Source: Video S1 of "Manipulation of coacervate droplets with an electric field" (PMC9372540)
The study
The authors work with a cell-free system. Mixing two oppositely charged molecules in water, the polycation PDDA and ATP, makes the solution separate into polymer-rich liquid droplets (coacervates) and a polymer-poor, counterion-rich liquid around them (the supernatant). They compare droplets left in this supernatant with droplets transferred to deionized water, and study how droplets respond to electric fields.

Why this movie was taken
It is part of the basic description of the starting material. It shows PDDA-ATP droplets in their equilibrium supernatant, not transferred to deionized water and with no electric field applied. There is one panel, in greyscale; it looks like transmitted light (the paper describes bright-field imaging, but not for this movie specifically), and no fluorescent marker is mentioned. Round outlines are droplets. The printed clock runs from 0.00 to 54.72 s over 115 frames, about 0.48 s apart if evenly spaced. Scale bar 20 µm.

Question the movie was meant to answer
How do droplets in their original supernatant behave over about a minute, including when neighbours come close to each other?

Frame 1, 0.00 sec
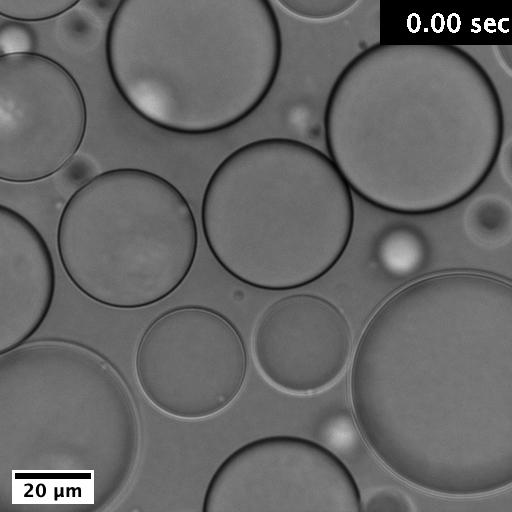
PDDA, a polycation, and ATP, a small multivalent anion, have condensed here into polymer-rich liquid droplets surrounded by polymer-poor supernatant. In complex coacervates generally, ion pairing and the release of small counterions drive this separation, and the bonds keep exchanging, so the material stays fluid. Interfacial tension rounds each droplet, and two droplets merge if the supernatant film between them drains and ruptures, since fusion reduces total interface. Because this supernatant is the one the droplets formed with, there should be little net exchange of polymer or salt across their surfaces. The movie tests whether droplets in that setting, with no field applied, stay separate or fuse when they meet.

The droplets look like relaxed liquid bodies: the fully visible ones are nearly circular, about 25 to 45 µm across, with largely uniform interiors lacking obvious vacuoles. Their differing rim contrast, and the blurred small spots, probably reflect different heights. The central droplet and its larger upper-right neighbour meet at their rims, yet both remain round and no neck joins them. Either a thin supernatant film still separates them or they partly overlap in depth; one frame cannot decide. This pair is a natural candidate for coalescence, but no fusion is visible yet.

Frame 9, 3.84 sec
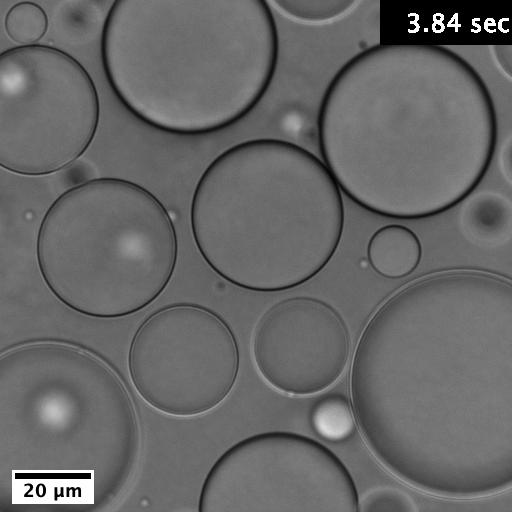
The population is coarsening, although contact alone does not trigger fusion. Between 3.36 and 3.84 s the large droplet cut off by the left edge vanishes. Its neighbours keep their diameters, so it probably fused with a droplet outside the field. The droplet beside it lurches about 5 µm into the vacated space while the one above is pushed aside, as expected if fusion drives supernatant flow. The droplet in the upper-left corner disappeared similarly within the first 0.5 s.

A small droplet overlapping the large upper one concentrates at its rim, then is gone by 2.40 s. In that step the host widens by just under 1% and stays wider, roughly the volume of a 13 µm droplet, so it was almost certainly absorbed. Other small droplets sharpen from bright blurs into crisp circles, so they are moving vertically into focus, probably settling because coacervate is denser than supernatant.

The central pair drifts together, still round and without a neck. If they truly touch, their supernatant film has survived nearly 4 s.

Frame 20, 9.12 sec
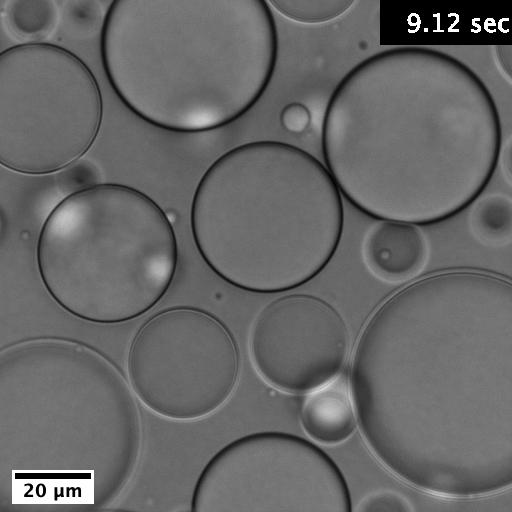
Small droplets keep raining through the sample onto the larger ones, and some are probably being absorbed. Three of them show one optical sequence in part: the one at top centre goes from bright blur to crisp circle, while those in the upper-left corner and beneath the large upper-right droplet go from crisp to dark and haloed. This one-way passage through focus strengthens the settling interpretation.

The spot on the left droplet slides toward its rim, as expected for a small droplet rolling down a curved flank on a lubricating supernatant film. By contrast, the spot over the upper-left droplet is gone by 4.80 s, and the one over the lower-left droplet vanishes between 8.16 and 9.12 s. Such abrupt loss away from the rim suggests film rupture and fusion, though the merger itself is not resolved.

The central pair stays round and neckless after 9 s, so if they touch, the film between them is draining slowly. Another out-of-focus droplet is probably arriving among the lower-right group.

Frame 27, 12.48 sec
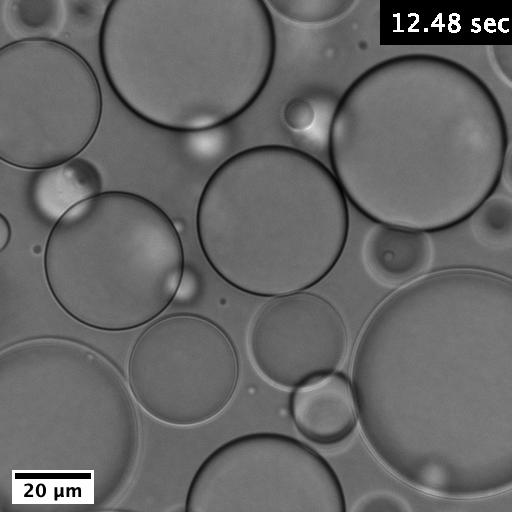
Small droplets reach the larger ones and slide down them without fusing at once, so contact here does not immediately rupture the supernatant film. The two spots on the left droplet, and the one on the large top droplet, cross their hosts' rims as intact bodies. Each sharpens as it descends, which fits rolling down a lubricated flank. Because these survivors stay visible, the spots lost abruptly earlier are still best explained by fusion.

The larger spot, now a droplet about 18 µm wide, drops into the gap between the left and upper-left droplets. Those neighbours separate by nearly 4 µm, probably wedged apart by its weight and the supernatant it displaces. The arrival predicted among the lower-right group has also come into focus, overlapping another small droplet without visible merging.

The central pair shifts together about 2 µm, still round and neckless, while the big lower droplets stay put, so this is local crowding rather than stage drift. The central droplet's rim now also meets the smaller one beneath it, again without fusion.

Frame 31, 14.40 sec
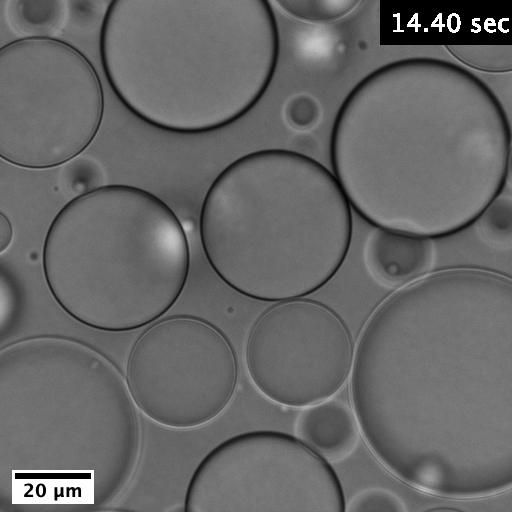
Film rupture now produces real coalescence, and droplet growth confirms it. Between 12.96 and 13.44 s, the 18 µm droplet wedged between the left and upper-left ones disappears, as does the smaller one at the left droplet's lower rim. The left droplet grows from about 36 to 38 µm, closely matching their combined volume. Below the central pair, a 25 µm droplet becomes about 27 µm as its neighbour of 17–18 µm vanishes, again roughly conserving volume. Both are round in the first frame afterward, so interfacial tension reshapes this fluid within about 0.5 s.

The upper-right droplet widens by about 1% in the same step, as the blur beside it vanishes. The top droplet does likewise by 13.92 s, when the blur beneath it is lost. Each gain equals a droplet of about 15 µm, so both were probably absorbed: sliding off delayed fusion rather than preventing it. Flow from one merger may have triggered the others, but their order is unresolved.

Between 13.92 and 14.40 s a droplet cut off by the right edge gives way to a rim lying partly behind the clock, probably another fusion. The central pair remains neckless, while new blurs suggest continuing settling.

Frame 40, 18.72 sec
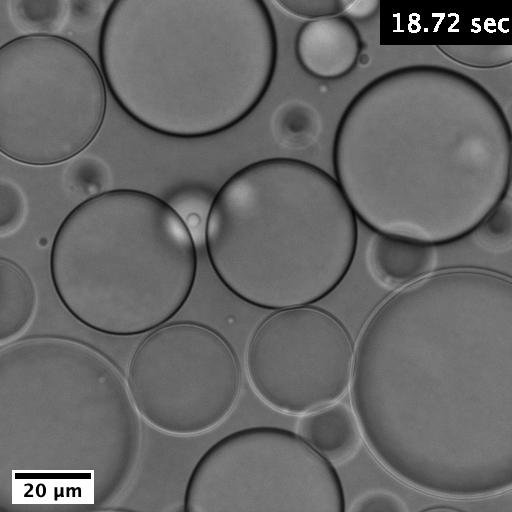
Settling now dominates, with no large droplets fusing. The droplet at top centre goes from a bright blur to a crisp circle about 16 µm wide in roughly 4 s. At the left edge another passes through focus to a pale rim, extending into view beside the left droplet. A third is coming down above the gap between the left and central droplets. Its blurred brightness first shows mainly on the left droplet's flank, then spans the gap and touches both rims, so it is probably sliding into the low point between them, like the earlier wedge.

Small droplets still merge into larger ones. The spot creeping to the rim of the big lower-right droplet vanishes between 18.24 and 18.72 s, probably as its film ruptured; it is too small to change the host measurably.

The left, central and upper-right droplets shift about 2 µm together while the big lower droplets stay put, probably pushed by arrivals or local flow. The central pair remains round and neckless through this, so its film, if they touch, tolerates slow shared motion.

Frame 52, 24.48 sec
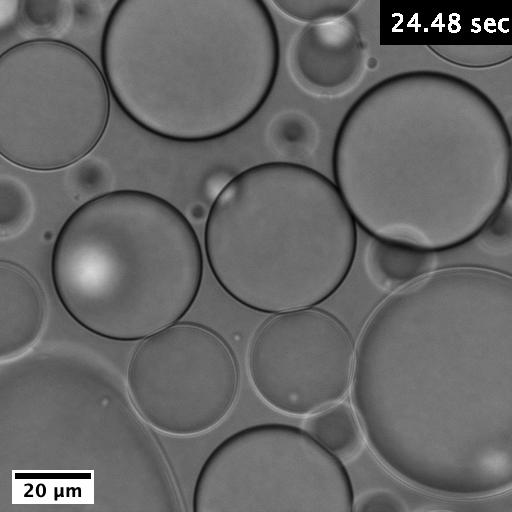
Two more fusions follow in quick succession, so large-scale coarsening continues alongside settling. The droplet descending into the gap did not lodge there as I predicted. Between 18.72 and 19.20 s it disappears as the left droplet widens by about 3%, the volume of a 17 µm droplet, while the central one stays the same size. Only a droplet a few micrometres wide remains in the gap, so one arrival can fuse while its tiny companion does not. In the next step, by 19.68 s, the big lower-left droplet's rim jumps outward and flattens, probably because it fused with a neighbour below the field. The bottom droplet shifts about 2 µm away at the same moment, as expected if it was pushed.

Afterward the changes are gradual. A broad glow on the left droplet tightens into a bright spot over 4 s, probably another droplet settling onto it. The central droplet's passenger slides across its rim intact, whereas the upper-right droplet's spot vanishes between 23.04 and 23.52 s, probably absorbed. The central pair remains neckless despite the nearby fusion.

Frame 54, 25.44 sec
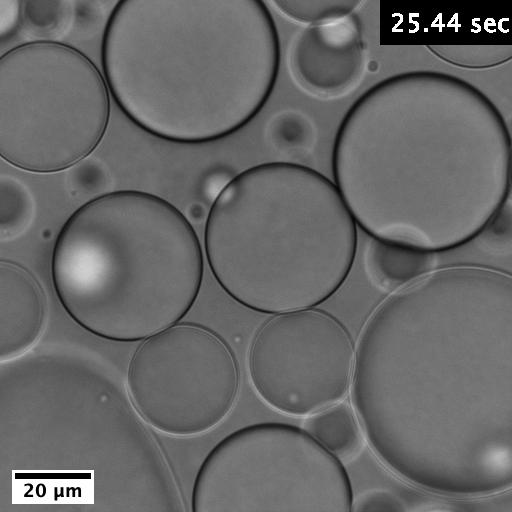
Settling continues for this second with no fusion: every large droplet keeps its size, and the central pair stays round and neckless. The droplet on top of the left one moves nearly 2 µm toward that host's outer rim without changing much in brightness. The sideways motion supports the idea that it has landed and is sliding down the curved flank on a supernatant film, rather than simply sinking from above. The one on the big lower-right droplet brightens as it shifts about 1 µm, probably doing the same; the one on the top-centre droplet shifts slightly less and hardly brightens.

The passenger at the central droplet's rim and its tiny neighbour in the gap hardly move and remain separate. Set against the sub-half-second fusions earlier, this quiet spell fits slow approach and film drainage taking up most of the time, with rupture and rounding brief.

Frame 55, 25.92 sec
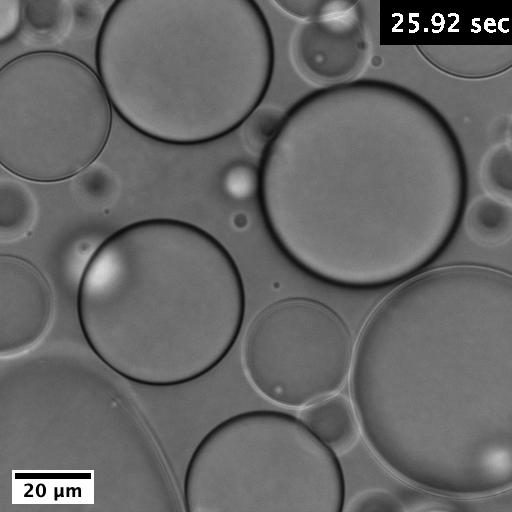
The film between the central pair finally ruptures. After more than 25 s round and neckless, droplets about 39 and 47 µm wide become one of about 54 µm between 25.44 and 25.92 s. The diameter matches their summed volume, and the new droplet sits within about 2 µm of their shared centre of mass. The outer surface area falls by about 20%, the energetic payoff of fusion. In projection their outlines stayed up to 0.8 µm apart until about 16 s and then closed, so the last approach and film drainage may have taken nearer 10 s than 25. The round product again puts rupture and relaxation within 0.5 s.

In the same step the left droplet grows from about 39 to 43 µm as its 28 µm lower neighbour vanishes, again conserving volume; their outlines had met only about 5 s earlier. Flow from one merger may have triggered the other, but their order is unresolved. The deeper droplet under the upper-right one is also no longer visible, either absorbed or hidden beneath the product.

The small passenger beside the central droplet and its tiny neighbour survive, moving inward with the retreating interface, probably in the supernatant it draws behind it. The passenger on the left droplet also persists, now straddling its host's displaced rim.

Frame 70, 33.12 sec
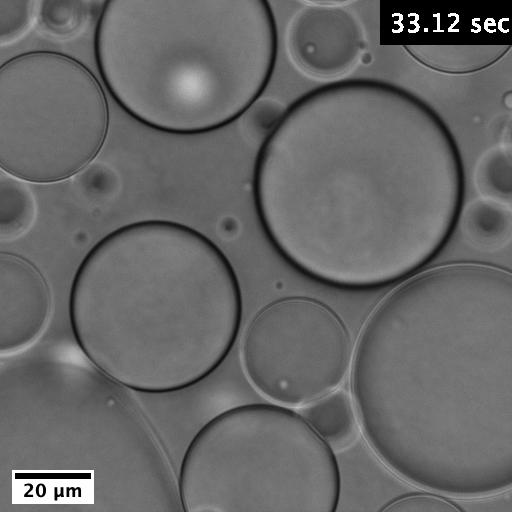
Fused droplets go on growing by swallowing the small ones that settle onto them, each passenger after its own delay. The left droplet's passenger, which survived the last merger, is gone by 26.88 s as its host widens from about 43 to 44 µm. On the large top droplet, a blurred arrival brightens from about 27.4 s, slides down the flank to the rim by 30.72 s, and is gone by 31.68 s. That host grows about 2.4%, roughly the volume of a 19 µm droplet, so this passenger fused rather than rolled off.

The 8–9 µm passenger beside the central droplet sharpens, then vanishes between 28.80 and 29.28 s, too small to enlarge its host. The top-centre droplet's passenger is lost in the same step. A speck remains beside the central droplet, possibly a satellite from incomplete coalescence. The big lower-right droplet's passenger disappears by 31.68 s, probably absorbed too.

The central fusion product stays round at about 54 µm. New blurs on the top droplet and beside the lower-left one indicate that settling continues to supply fusion partners.

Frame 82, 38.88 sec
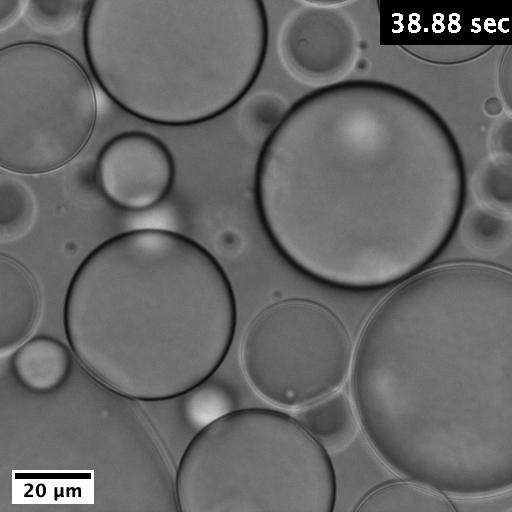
Settling resumes in a burst and pushes the large droplets apart, while none of them fuse with each other. A droplet first seen as a faint blur above the left droplet brightens from about 34 s and moves about 9 µm away from that host as it sharpens into a 20 µm circle. It has probably slid down the host's flank into the gap. As it sinks, the left droplet and the top and upper-left ones retreat, widening the gap between left and top by about 4 µm. The central fusion product hardly moves, so this looks like wedging rather than stage drift.

A second droplet follows the same route, glowing on the left droplet's flank from 36.48 s and crossing its rim from about 37.9 s. The blur beside the lower-left droplet comes into focus at about 14 µm, confirming its arrival, and another descends above the bottom droplet. All four remain unmerged.

Only the top droplet's passenger is lost, by 34.08 s. The host widens by about 1% in that step and stays wider, matching a droplet of about 15 µm, so film rupture and fusion are the likely cause. A new passenger is drifting toward the central droplet's rim.

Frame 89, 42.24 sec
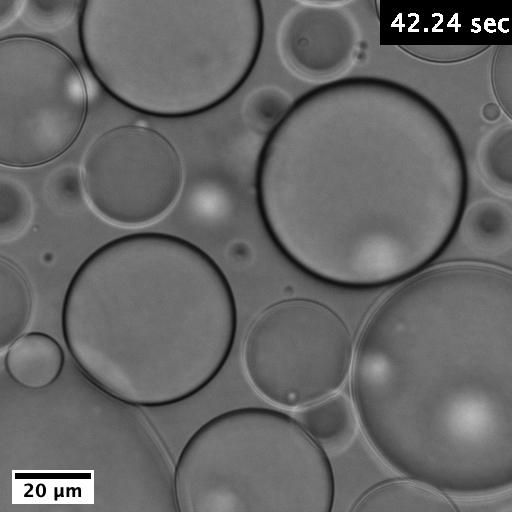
The two settlers above the left droplet fuse with each other, not with the large neighbours they had been wedging apart. The first sinks through focus to a pale rim while the second follows and sharpens; they overlap for about 2 s, still separate. Between 41.76 and 42.24 s, droplets about 21 and 19 µm wide become one round droplet of about 26 µm, near their centre of mass and roughly conserving volume. Their neighbours above retreat another 2–3 µm, consistent with continued wedging.

In the same step the 14 µm droplet between the left and bottom droplets vanishes. The left droplet widens by about 1% and stays wider, matching that volume, while the bottom one does not change, so the left droplet probably absorbed it. The upper passenger on the central droplet is lost by 39.84 s, away from the rim, as its host widens by about 0.5%, which favours film rupture. At the right edge, two overlapping droplets became one by 39.36 s.

New blurs brighten in the gap beside the central droplet and over the lower-right one, so settling keeps renewing the supply.

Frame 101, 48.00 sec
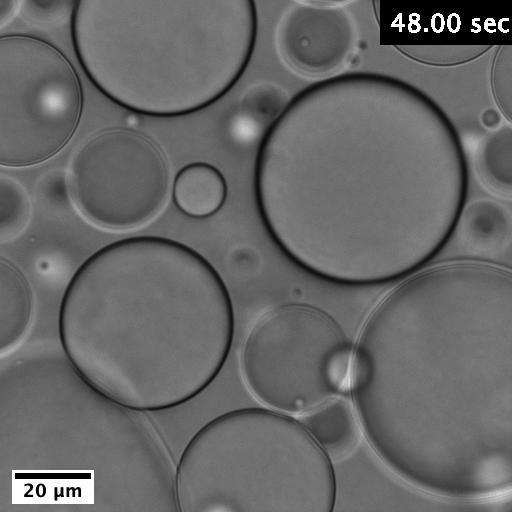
Settlers now meet contrasting fates. The roughly 30 µm droplet cut off by the bottom edge is gone by 44.16 s. The big lower-right droplet it overlapped does not measurably widen, while the bottom droplet shifts about 1 µm toward the vacated space, so it probably fused with a neighbour beyond the field. The next step, to 44.64 s, removes the central droplet's passenger, one of two spots on the upper-left droplet, and the 15 µm droplet between the left and lower-left ones. The central droplet widens by about 0.4%, consistent with absorbing its passenger. The other settlers keep sinking smoothly through the burst. Flow or vibration breaking well-drained films could explain the clustering, though chance remains possible.

The large blur over the lower-right droplet brightens, then vanishes between 45.12 and 45.60 s, far from the rim. Its host widens by about 1%, the volume of an 18 µm droplet, which supports film rupture and fusion. Its smaller companion instead slides down the flank and sits intact as a 12 µm circle over the contact with the neighbouring droplet.

In the gap beside the central droplet, the predicted arrival sharpens to 14 µm, while the 26 µm fusion product retreats about 3 µm, probably wedged aside.

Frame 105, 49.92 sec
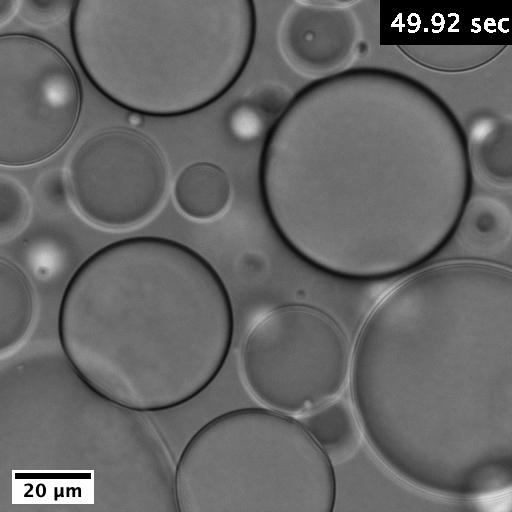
Another large fusion opens space that neighbours then move into. Between 48.48 and 48.96 s the droplet at the upper right edge disappears while the one beneath the clock shifts toward it and its lower rim moves outward, so these two probably merged. The small droplet beside them is lost in the same step, probably absorbed too. The central droplet stays about 54 µm wide but moves nearly 2 µm toward the vacated space, and the neighbour on its right follows, as expected if the contracting pair draws supernatant behind it.

The 12 µm droplet over the lower-right contact survives that event, then vanishes between 49.44 and 49.92 s. Its smaller neighbour does not visibly grow, although absorption should widen it by roughly 3%, so the big droplet is the likelier recipient.

Settling continues: the 14 µm droplet in the gap passes through focus to a pale rim, the lower-right passenger slides to its host's rim, and new blurs brighten between the larger droplets.

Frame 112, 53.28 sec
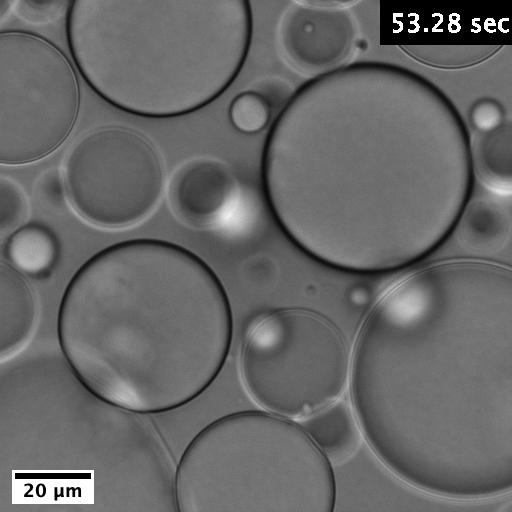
Settling dominates again: no large droplets fuse, and the only losses are small passengers. The upper-left droplet's passenger disappears between 50.40 and 50.88 s, still a few micrometres inside the rim, so its film probably ruptured; the host does not measurably widen. The big lower-right droplet's passenger is gone from its lower rim by 53.28 s, probably absorbed too.

New arrivals sharpen in the supernatant gaps. One about 10 µm wide comes into focus between the top and central droplets, another of about 12 µm shifts roughly 4 µm away from the left droplet, and a tiny one emerges intact from the lower-right droplet's flank. A larger one brightens on that same flank close to the central droplet, and another, still blurred, brightens beside the 14 µm droplet in the gap, which drops further from focus. The central droplet, still about 54 µm, drifts gradually by about 1.5 µm, probably through crowding or residual flow.

Nearly a minute in, both supply and fusion persist: these droplets coarsen without a field, limited mainly by arrival and film drainage.

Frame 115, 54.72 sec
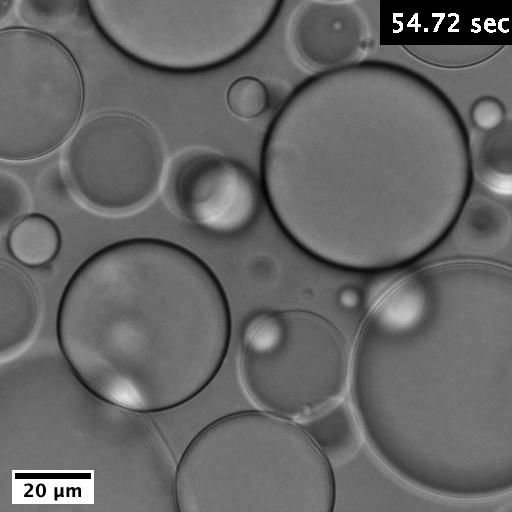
Large-scale coarsening continues to the end: the top droplet has probably fused with a neighbour beyond the field between 53.28 and 53.76 s. Its centre jumps about 16 µm outward, and the curvature of its visible part implies growth from roughly 48 to 54 µm, as if it gained a partner near 37 µm. It then holds still, so rupture and relaxation again fit within 0.5 s.

In the same step the 26 µm fusion product and the small droplet beside the central one move 3–4 µm toward the vacated space, as expected if supernatant is drawn in behind. The top-centre droplet, on the side toward which the top droplet moved, is pushed away by 2–3 µm. No visible passenger is lost, which weakens the idea that nearby flow readily triggers fusion.

The blurred arrival in the gap sharpens to about 17 µm, overlapping the deeper droplet without merging. In their own supernatant these droplets remain fusion-competent, with survival of contacts probably set by film drainage.

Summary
PDDA and ATP form polymer-rich liquid droplets that interfacial tension keeps round. Where droplets meet, a supernatant film must drain and rupture before they can merge, and merging lowers the total interface. Throughout the movie, small droplets arrive from above or below the focal plane, most likely by settling. They land on larger ones, slide along their flanks, and either fuse or lodge in gaps and wedge neighbours apart. Several hosts widen by about 1% exactly when a passenger vanishes, so many of these losses are fusions.

Large fusions punctuate this. At 12.96–13.44 s two mid-sized droplets absorbed small neighbours. Between 25.44 and 25.92 s the central pair, whose outlines lay within 1 µm from 0.00 s and met in projection after about 16 s, became one 54 µm droplet as the left droplet also absorbed a neighbour. Between 41.76 and 42.24 s two arrivals fused with each other. Where both partners were in view, volume was roughly conserved. Each product was round in the next frame, so rupture and rounding took under about 0.5 s. Some fusions near the edges, including the last at 53.28–53.76 s, are inferred. The population coarsened but did not run out of small droplets.

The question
In their original supernatant, the droplets stay liquid, move as neighbours jostle them, and coalesce when neighbours meet, though not at once. The movie answers this clearly. The central pair is separate at 0.00 and 14.40 s and is a single droplet at 25.92 s, with matching volume; the left droplet's growth with loss of its lower neighbour in the same step supports it. Small settlers fuse too (42.24 s).

What sets the delay is only partly answered. Film drainage fits, but one focal plane cannot show when rims truly touched, and no intermediate neck was caught. With no deionized-water droplets here, the movie cannot show whether the supernatant itself permits fusion. In other work, PDDA-ATP droplets coalesced within minutes in supernatant but resisted fusion after transfer to distilled water, until enough salt or supernatant was added back; the authors attribute this to an ionically crosslinked interface (PMC11338219).

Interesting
1. Some apparent contacts survive for tens of seconds. The small droplet wedged among the lower-right group remains from 14.40 to 54.72 s while others fuse. It may have a stable film or adhere to the chamber floor below its neighbours' rims. Persistence is certain; the cause is not. Confocal stacks of labelled PDDA would reveal true contact, and interference imaging the film.

2. Fusions cluster (13.44, 25.92, 43.68–44.64 s). Flow from one merger may rupture well-drained films nearby, but chance or vibration could explain it, and some passengers survived close fusions. My confidence is low. High-speed imaging with event statistics against random timing, or fusions induced by optical tweezers, would test it.

3. Large products round within 0.5 s, which suggests low viscosity relative to interfacial tension. I am fairly confident, but this gives only an upper limit on relaxation time, and in some other condensates shear relaxation, not just that ratio, governs fusion time (PMC8514506). Filming necks at hundreds of frames per second across sizes and salt concentrations, alongside rheology, would separate the two.

